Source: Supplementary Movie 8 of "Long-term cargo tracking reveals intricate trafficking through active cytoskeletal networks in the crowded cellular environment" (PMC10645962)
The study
The authors use interferometric scattering (iSCAT) microscopy, which needs no label, to follow many cargos (vesicles) at once in living COS-7 cells (monkey kidney fibroblast line) and study how they travel along the cytoskeleton.

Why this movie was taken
It follows one "dimeric cargo", two cargos travelling as a pair, in an untreated cell that had been fed 20-nm fluorescent beads. No fluorescence is shown. The same region appears twice. Judging by appearance, the left is the static-background-removed (SBR) image, showing moving and still structures in bright and dark contrast. The right is the time-differential (TD) image, where stationary objects largely cancel and a cargo moving faster than about 200 nm/s appears as a dark and bright spot pair; dark to bright gives its direction. Images were taken at 50 Hz; the printed clock runs from 0.00 to 46.32 s. The scale bar length is not stated in the material available.

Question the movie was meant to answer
How does a paired cargo move through the crowded cytoplasm, and how does its surroundings affect its motion?

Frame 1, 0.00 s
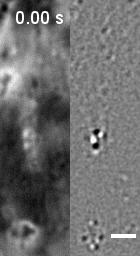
In this COS-7 cell, membrane-bound cargos are moving through a cytoplasm packed with organelles and filaments. From other work, kinesin motors generally carry such vesicles toward microtubule plus ends and dynein toward minus ends. Runs alternate with pauses when motors detach, oppose one another or meet obstacles, and actin and neighbouring membranes can hinder or tether the load. iSCAT detects all of this by scattered light, so a cargo's brightness also depends on its height and does not identify it. The movie asks whether two cargos travel as a linked unit, and what their surroundings do to that travel.

At the start, a compact cargo group midway along the strip already has a two-part form and is moving: the SBR image shows two bright spots in line, about half a scale bar apart, the fainter one nearer the large ring-like body at the lower end. The TD image shows two closely stacked dark-to-bright pairs, both pointing roughly toward that body. That fits two cargos moving together, though one frame cannot show that they are joined, and interference fringes may add to the pattern. They lie on an elongated bright structure, possibly an organelle, along the same axis. The ring-like body, probably a large vesicle or other organelle, gives scattered small spots around its rim, suggesting jostling or slight shifts rather than directed transport. Most other structures cancel, so they are nearly stationary on this timescale.

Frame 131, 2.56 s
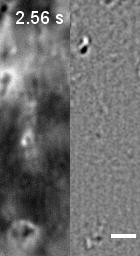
The mid-strip group makes a short advance toward the large ring-like body and then stops within the first second. Its main bright SBR spot moves about a third of a scale bar in 0.9 s, a pace that fits motor pulling. Meanwhile its two-part form changes: the fainter spot ahead disappears by 0.40 s, and an arm appears beside the main spot, making the hook that then stays almost in place through 2.56 s. In TD at 0.48 s one pair points toward the ring-like body while its neighbour lies across that axis, and by 0.88 s both have nearly cancelled. Two linked cargos swinging from in line to side by side would look like this; one of them changing height over a fixed membrane would look similar. Opposing motors, motor detachment or a tether could cause the stop; the frames cannot separate these.

A different object, near the bright hollow body at the other end, starts moving at about 2.16 s and is strong at 2.56 s, its dark-to-bright order pointing away from the ring-like body. No signal travels between the sites, so it is probably another cargo. The ring-like body keeps jostling in place.

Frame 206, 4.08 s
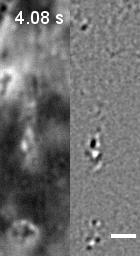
The mid-strip group has left its pause and is creeping toward the large ring-like body. It is still silent in TD at 2.88 s but strongly active by 3.12 s, weakens at 3.60-3.84 s and revives at 4.08 s with dark leading to bright. In SBR its bright spot shifts only slightly that way while the hook-shaped structure lengthens. A motor pulling one part of a linked or tethered load could do this; two cargos shifting against each other, or a tilt, would look similar.

The cargo near the other end moves the opposite way in steps, stalling around 2.88-3.12 s, advancing again by 3.36 s and weakening by 4.08 s. This resembles motor-driven runs broken by pauses, but the track and its polarity are unseen. Beside it, faint thin lines flicker, probably shifting filaments or ER tubules, without visibly touching the cargo. The ring-like body still jostles in place.

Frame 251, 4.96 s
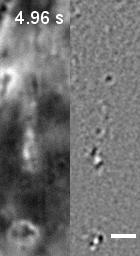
The mid-strip cargo group keeps creeping toward the large ring-like body, slowing and then picking up again. Its TD pair is strong until 4.40 s, fades through 4.56-4.80 s and strengthens again by 4.96 s, always with dark leading to bright in that direction. In SBR its bright spot advances by only about a quarter of the scale bar and draws into line with the neighbouring bright material, so the hook becomes a straighter rod. This sustained direction makes directed pulling, probably by motors, more likely than the back-and-forth shifting suggested earlier. A load dragged against a tether or crowded membranes could advance this haltingly, but two separate cargos still cannot be resolved.

The ring-like body's spots weaken, then return with their contrast reversed, which fits jostling in place. The cargo near the other end is silent by 4.24 s, so it has paused or moved out of view. Thin lines flicker there at 4.40-4.56 s and fade, probably filament or ER movement.

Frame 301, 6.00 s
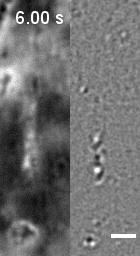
The mid-strip cargo group makes its steadiest advance so far toward the large ring-like body, then hesitates. Its TD pair strengthens through 5.36-5.52 s, nearly vanishes by 5.84 s and is back by 6.00 s, still dark leading to bright. In SBR the bright leading spot moves nearly half a scale bar along the rod, faster than before, while bright material remains behind it. This supports motor-driven transport along a track, probably a microtubule, with a brief stall when motors detach or the load meets resistance.

Behind it, a second site shows its own signal. It begins weakly dark to bright, but from 5.84 s its order reverses, so a bright object there would now be moving away from the ring-like body. It could be a linked partner or stretched membrane springing back, or a separate cargo; a dark object moving forward would look the same. The two parts are therefore not moving as a rigid pair here, though a flexible link remains possible.

The ring-like body's spots fade and return, still jostling in place.

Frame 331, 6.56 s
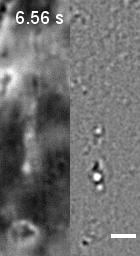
The mid-strip structure is now being drawn out from both ends. The leading cargo presses on toward the large ring-like body: its TD pair is strongest around 6.24-6.40 s and weaker by 6.56 s. The trailing part keeps heading the other way. Its TD signal is diffuse at first, then gathers into one compact bright spot farther back, so the gap between the two TD spots widens from a little over one scale bar to nearly two. In SBR the rod, fairly even at 6.00 s, now shows a distinct bright spot toward each end with dimmer material between.

This favours two cargos, or two ends of one deformable membrane, over a rigid pair. Opposing motors could be pulling them apart; alternatively, the trailing part could be recoiling as a tether slackens or breaks. The dim bridge could be stretched membrane or simply overlapping fringes, so a remaining link is unproven.

The ring-like body's jostling largely subsides by 6.48 s.

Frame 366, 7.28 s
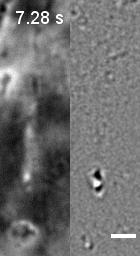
The trailing part has finished its backward movement and settled, while the leading cargo continues toward the large ring-like body. The trailing TD spot fades from 6.72 s and is gone by 7.04 s, although its bright material remains in SBR, so it has slowed or stopped rather than left. The leading SBR spot advances by roughly a third of a scale bar, stretching the rod. A brief recoil into a new resting position fits this better than sustained opposing pulls, but an attached, elongating membrane or overlapping fringes could still explain the dim bridge.

The leading TD signal dips around 6.88 s, then strengthens by 7.20 s into two stacked dark-to-bright pairs. A fainter spot appears ahead of the bright one in SBR, and the spacing in TD hardly changes as they advance. This makes the leading group itself a candidate for the dimer, two cargos sharing one motor-driven run, though an interference sidelobe would also keep pace. The ring-like body's rim resumes jostling.

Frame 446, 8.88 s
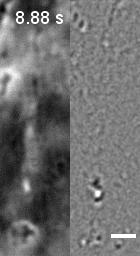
The leading cargo is pulling clear of the rod and moving more slowly as it continues toward the large ring-like body. Its bright SBR spot advances about 0.4 scale bar in 1.6 s, a little over half its previous pace, and the progress is spread fairly evenly across the interval. Its TD signal weakens from 7.84 s and partly recovers by 8.88 s, with dark still leading to bright. Fewer engaged motors, or greater drag from crowded cytoplasm, could slow it this way.

A dimmer gap now separates the cargo from the rod, which stays behind without visibly following or shortening. This weakens the earlier idea of one membrane being stretched: the cargo may instead have slid along or over a stationary organelle, though a thin tether could go unseen.

The fainter spot ahead keeps pace at first but loses contrast and is only a faint shoulder from about 8.0 s. An interference sidelobe, or a second cargo moving out of focus, would both do this, so it does not settle whether there are two. The main spot grows longer by 8.88 s and could hold two closely packed vesicles. The ring-like body's rim keeps jostling.

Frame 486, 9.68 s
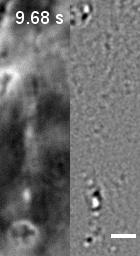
The leading cargo picks up speed again toward the large ring-like body, as expected if its motors re-engaged or it got past a patch of resistance. Its bright SBR spot advances a little over a third of a scale bar in 0.8 s, about twice the previous pace, and its TD pair strengthens by 9.04 s and stays strong. The rod does not follow and the gap widens, so this run looks independent of it.

The cargo also turns as it travels: its elongated SBR spot, slanted at 8.88 s, swings closer to the line of travel, and the TD pair's axis rotates too. Two closely packed vesicles pivoting about their motor attachment could do this, as could one elongated vesicle or a bend in the track.

At the far end, another cargo starts a run away from the ring-like body by 9.04 s, with bright leading dark outward through 9.68 s. Whether it is the one that paused earlier is unclear. The ring-like body still jostles.

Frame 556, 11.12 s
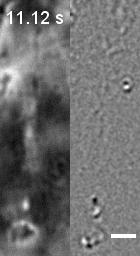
The leading cargo slows as it closes on the large ring-like body. Its bright SBR spot moves about 0.4 scale bar in 1.44 s, but more than half of that is done by 10.16 s, the end of the fast run; after about 10.6 s it advances at less than a third of that pace. The TD pair is strong through 9.92 s, weak at 10.16-10.40 s and stronger again from 10.64 s, with dark still leading to bright. It does not reverse, so extra drag near the ring or loss of some motors fits better than a switch to opposing motors.

At about 10.2-10.6 s the SBR spot has a bright front and a fainter tail, and by 11.12 s it is more compact. Two vesicles in tandem closing up would look like this, but so would one elongated vesicle tilting.

TD spots appear between cargo and ring at 10.40 and 10.88 s, and the ring's outline becomes slightly less round by 11.12 s. The ring may be deforming or tilting; contact with the cargo is unproven.

The far-end cargo's signal fades, so it has paused or left view. Another object becomes active abruptly at 11.04 s, to one side of the rod's far end, with no clear direction yet.

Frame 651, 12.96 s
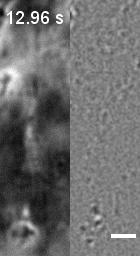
The leading cargo is stalling as it reaches the large ring-like body. Its bright SBR spot advances only about a quarter of a scale bar in 1.84 s, roughly half the previous pace, and by 12.96 s the dark gap to the ring's rim has almost closed. The TD pair is strong until 11.76 s, weakens, partly revives near 12.64 s and is faint by 12.96 s, with dark still leading to bright.

This late slowing fits the ring acting as an obstacle that motors pull the load against, though motor loss or tethering near its membrane would look alike. The near rim is not visibly pushed back, and the cargo could be passing above or below it, so physical contact remains unproven. The extra TD spots where they meet at 12.64 s could be the cargo turning, the rim shifting or overlapping fringes. They do not resolve two vesicles.

The ring still jostles, more weakly by 12.96 s. The object active at 11.12 s is almost silent by 11.44 s, so it made a brief jump or left focus rather than starting a run.

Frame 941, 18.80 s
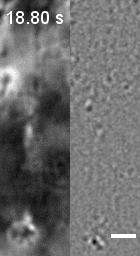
The cargo is now held up at the large ring-like body, creeping along the rim rather than pushing straight on. Over nearly 6 s its bright spot gains only about 0.3 scale bar and drifts slightly sideways, toward the rim's near shoulder. From about 13 s a second bright spot grows in place on that shoulder and is strong by 16.88-18.80 s, a little over a third of a scale bar from the cargo. No steady dark-to-bright TD pair marks a run, so the cargo creeps or pauses, though brief steps between the sampled moments could be missed.

The second spot does not travel out from the cargo: it brightens where the rim already had a weak bright patch. A front vesicle overlapping the rim could do this, but so could rim membrane tilted, pressed or brightened by overlap with the cargo, so it is not firm evidence for two vesicles. Motors probably still pull at a partly blocked load, or membrane tethers hold it.

The ring's TD spots wax, wane and switch contrast, fitting jostling or deformation without net travel. The rod stays behind, its near part dimmer. Beyond it, the object that flickered at 11.04 s bursts into activity again at about 14.5, 15.4, 17.4 and 18.4 s in the same place, so it is probably tethered or trapped rather than running.

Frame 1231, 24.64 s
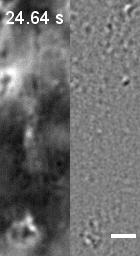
The cargo stays held at the large ring-like body for another 6 s: its SBR spot and the bright spot on the rim's near shoulder keep nearly the same positions and spacing, and the TD spots there change contrast without turning into a run. A persistent form with no net travel fits a cargo caught on an obstacle or tethered to its membrane. Whether the rim spot is its partner or a bright part of the ring remains open.

Transport elsewhere continues, so the stall is local. A cargo between the rod and the bright hollow body travels away from the ring from about 18.9 s, covering about 2.5 scale bars by 23.68 s along a nearly straight path, as expected for motors on a microtubule. At over half a scale bar per second it is as fast as the held cargo's best runs. Its TD contrast becomes mixed at 21.68-22.64 s, perhaps as its height changes. At 21.68 s another object beside the hollow body briefly points the opposite way, hinting at two-way traffic. The object on the opposite side of the strip that flickered before 18.80 s bursts again near 19.5, 21.3, 23.6 and 24.5 s without leaving its place, so it behaves like a trapped or tethered cargo.

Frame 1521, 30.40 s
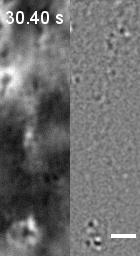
The cargo stays held on the rim of the large ring-like body, but its shape changes: it compacts without travelling on. In SBR the two spots, still separate and slanted along the near shoulder at 24.64 s, merge by about 29 s into one elongated spot. Its outer part shifts sideways, away from the original line of approach and over the rim's bright spot, so the whole now stands more upright from the rim, while its outer tip barely moves. Two linked vesicles could do this if motors or thermal forces swung the outer one around a held point. A cargo settling onto a bright patch of rim, a bent vesicle straightening, or a height change blurring the two together, would look alike.

The ring's TD spots are weak at 25.60 s and strong from 28.48 s, but lie largely along its body and opposite rim rather than on the cargo, and form no consistent pair. The ring is therefore probably jostling or deforming beneath a tethered or blocked load.

The traffic beyond the rod quietens by 25.60 s, so that cargo paused or left focus. Near the far end, a new bright elongated object is evident by 29.44 s with strong but mixed TD signals, giving no clear direction.

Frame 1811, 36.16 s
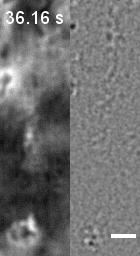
The cargo remains held on the ring-like body's near shoulder, now about 17 s after it was first clearly stalled there. Its compact, elongated SBR spot keeps its position, slant and length, so the rearrangement seen by 30.40 s has lasted. A stable resting form fits a tether or a tight wedge better than motors still swinging one vesicle around the other, though balanced motor forces could also hold it.

The ring moves without carrying the cargo off. Its TD signal peaks at 31.36-32.32 s on the rim opposite the cargo, with bright and dark changing order, then weakens, partly revives at 35.20 s and is faint again by 36.16 s. This is local jostling or deformation rather than travel.

Away from the ring, activity comes in local bursts. Near the far end, a thin, curved bright strand is active from about 33.1 to 35.4 s, with only a brief lull near 34.2 s. Its TD spots lie side by side and change order along it while it stays in place, so it is probably bending, as an ER tubule or filament would, rather than carrying a run. The rod stays nearly stationary.

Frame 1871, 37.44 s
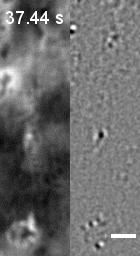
The held cargo and the rod it left both become active again, but neither sets off on a run. The paired cargo keeps its place on the ring-like body's near shoulder in SBR, while TD spots gather at that shoulder by 36.96-37.20 s and by 37.44 s form a slanted row from the cargo across the near rim. The opposite rim shows changing pairs throughout. Cargo and ring membrane are probably being jostled together, as expected if tethered or wedged, though independent movements could coincide.

The rod, called stationary until now, develops a weak TD signal by 36.40-36.64 s that becomes a strong dark spot flanked by bright ones at 37.44 s. Its brightest part dims slightly in SBR with little displacement. A local shift, tilt or height change fits better than transport; a second cargo passing over it is possible.

Beyond the hollow body, an object at the strip's edge strengthens into a dark-to-bright pair pointing away from the ring, possibly starting a run.

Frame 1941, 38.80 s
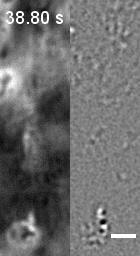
The held pair abruptly becomes active on the ring-like body's near shoulder, its strongest activity there since it was caught. The shoulder is nearly silent at 38.32 s, yet by 38.80 s TD shows a stack of strong spots along the cargo. The outer part reads dark to bright sideways across its axis, while the inner part points into the ring. In SBR the cargo is still attached, but looks thinner and slightly more upright. Two linked vesicles pivoting about a held point would move their parts in different directions like this, perhaps as motors re-engage or a tether gives. Bending of one vesicle or overlap with rim motion remains possible, and escape is not yet shown.

Before this, the ring's activity lay mainly on its opposite rim, so cargo and ring need not move together. The rod's signal fades by 38.08 s and its SBR bright part is now more even, supporting a local shift or tilt. The edge object falls silent by 37.84 s and only flickers back, so no run within view followed.

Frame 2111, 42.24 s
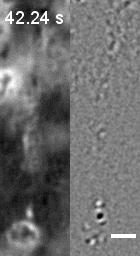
The cargo comes off the large ring-like body in two steps and begins moving back the way it came, a reversal after nearly 30 s of being held. The burst at 38.80 s is the first step: by about 39.6 s the cargo's outer end has drawn back roughly a tenth of a scale bar and a dim neck has opened between it and the rim's bright spot. It then rests, partly detached, until about 41.4 s. By 41.60 s strong TD activity returns, with dark leading to bright away from the ring, and by 42.24 s the bright spot has retreated another tenth of a scale bar and the gap is darker.

A switch in the winning motor team, for example from kinesin to dynein or the reverse, could pull the load off an obstacle; in reconstituted vesicles, reversals are often preceded by a tug-of-war that stretches the vesicle [PMC10662051]. Recoil after a tether broke is also possible. The hold was therefore reversible.

The rim's bright spot does not leave with the cargo: from about 41.9 s it dims in place, and some of it remains. It was therefore probably rim membrane brightened by contact or overlap rather than a partner vesicle, though a vesicle changing height there cannot be excluded. The ring stays in place and looks rounder.

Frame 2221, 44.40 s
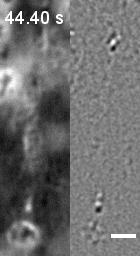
The freed cargo keeps backing away from the large ring-like body, slowly and haltingly, so its reversal is sustained. It hesitates first: the TD pair weakens by 42.56 s and is faint at 42.96 s, then is strong again from 43.28 s, with dark leading to bright away from the ring throughout. The SBR spot retreats only about a quarter of a scale bar in 2.2 s, much slower than its fastest approach. Continued travel after a pause makes motor pulling more likely than a single elastic recoil. Crowding or a residual membrane tether could slow it, though none is visible.

The cargo's brighter part lies nearer the ring, with a fainter, narrow part now leading and its own weak TD band moving in step. This matches its layout just before it reached the ring, at about 10.2-10.6 s, so it has probably backed out without turning around. The hold itself hides the order, so parts could have swapped there.

The ring stays in place, jostling more weakly. An object near the far end becomes abruptly active at 44.40 s, without a clear direction.

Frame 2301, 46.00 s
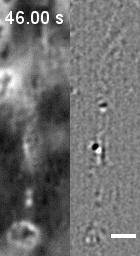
The freed cargo now resolves into two bright SBR spots in line along its path, the clearest evidence so far that it is a pair. Until 45.44 s its fainter leading part tapers off the brighter rear one; by 45.76-46.00 s the front stands out as a separate spot about 0.4 scale bar ahead. The front spot brightens while the spacing stays the same, so the partners are probably not spreading apart; the front one has more likely risen into better contrast or turned into view. A moving sidelobe could keep that spacing but would not be expected to brighten alone. The pair creeps less than a quarter of a scale bar away from the large ring-like body, and its TD signal is faint by 46.00 s, so it is slowing or pausing. The link itself is unseen.

Part of the rod moves the opposite way, toward the pair. Its TD signal starts by 45.20 s and becomes intense, and its brightest SBR part brightens and shifts about a fifth of a scale bar. This could be a cargo on the rod or the organelle deforming. Behind it, another object points the same way from about 45.84 s. Opposing traffic may therefore meet the pair, but no contact is visible. The ring still jostles.

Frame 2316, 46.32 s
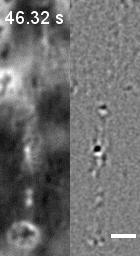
The freed pair pauses about half a scale bar clear of the large ring-like body, without breaking up. Its two SBR spots keep their places and spacing, and its TD signal almost vanishes by 46.16 s, then returns only faintly without a clear direction, so any remaining creep is too slow for TD to report. The motors may have detached or reached a balance; in another cell line, pauses of Rab6A vesicles were mostly motor-engaged states working against local resistance [PMC12937800]. A tether or crowding could also hold the pair.

On the rod, the bright part brightens and moves another eighth of a scale bar or so toward the pair as its TD axis swings into line with the strip. This steady advance favours a cargo travelling along the rod over a simple tilt. The object behind it follows more slowly, its signal weakening by 46.32 s. More than a scale bar still separates the rod's moving spot from the pair, so any encounter lies beyond the movie.

Overall, the cargo ran haltingly, was held for nearly 30 s at the ring, and escaped by reversing in two steps, while its two-part form, glimpsed at the start, became clear only late.

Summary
In this COS-7 cell, motors probably carry the cargo along a cytoskeletal track, while crowding, tethers and motor turnover interrupt it. The cargo, two spots in line at 0 s, advances about a third of a scale bar beside a rod-like organelle, rearranges into a hook and stops until about 3 s. It then advances haltingly toward the large ring-like body, at up to about half a scale bar per second between 5 and 10 s. Around 6 s, material behind it briefly moves the opposite way; the rod then stays behind as the cargo pulls clear. The cargo slows at the ring by 12.96 s and is held at its rim for nearly 30 s, creeping along the rim and changing shape. A burst near 38.8 s partly detaches it; from about 41.5 s it leaves the rim and reverses, then creeps away and pauses by 46.32 s as two spots in line. The ring jostles in place throughout. Other cargos start and stop elsewhere, so transport remains active while this one is held. Motors, track and tethers are all inferred.

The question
The movie answers this partly. The likely pair moves in slow, uneven runs with pauses, changes shape and orientation, and can reverse. Its long stop at the ring and its departure by 42.24 s show that the stop is local and reversible. The ring is therefore probably an obstacle or tethering site, as the authors' description of a "large obstacle" also suggests, but the cargo could lie above or below it, or its motors could have stalled there by coincidence. In other cells, crossings too tight for a vesicle make it pause [PMC5482975]. The two-part form shows at 0 s and most clearly at 45.76-46.32 s. The second spot seen at the rim during the hold is weak evidence for a pair, because it grew and dimmed in place on the ring. Supplementary Movie 10, on the same clock, supports a stable pair: after a second hold at the ring, a fainter spot keeps about half a scale bar ahead of a brighter one over several scale bars of travel. A physical link, the track and the motors are not shown.

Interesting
First, the brighter part is nearer the ring both late in the approach (10.2-10.6 s) and in the retreat (46.32 s), so the pair may back out without turning, with motors of both directions aboard. At about 7 s, however, a fainter spot lay ahead, so the partners may swap or rotate. Confidence is moderate for the layout, low for the mechanism. Labelling the partners differently, imaging microtubules and acutely inhibiting dynein or kinesin would test it.

Second, the rim's near shoulder brightens as the cargo arrives (from about 13 s) and dims in place as it leaves (about 42 s). The cargo may press or pull on the ring's membrane through a contact, or merely overlap it. Confidence is high for the brightness change, low for its cause. Membrane and organelle markers with three-dimensional imaging could distinguish these.

Third, material moves backward as the cargo leaves the rod around 6 s, and at 45-46 s another spot advances along the rod toward the returning pair. The first could be membrane separation or tether recoil. The second is probably oncoming traffic on the same path: in Supplementary Movie 9 it reaches the pair at about 48-49 s, and a bright spot is travelling back to the ring by 57 s. The authors describe a head-on collision with an oppositely moving cargo. Confidence is moderate for a shared path, low for fission. Membrane and microtubule labels would test both.

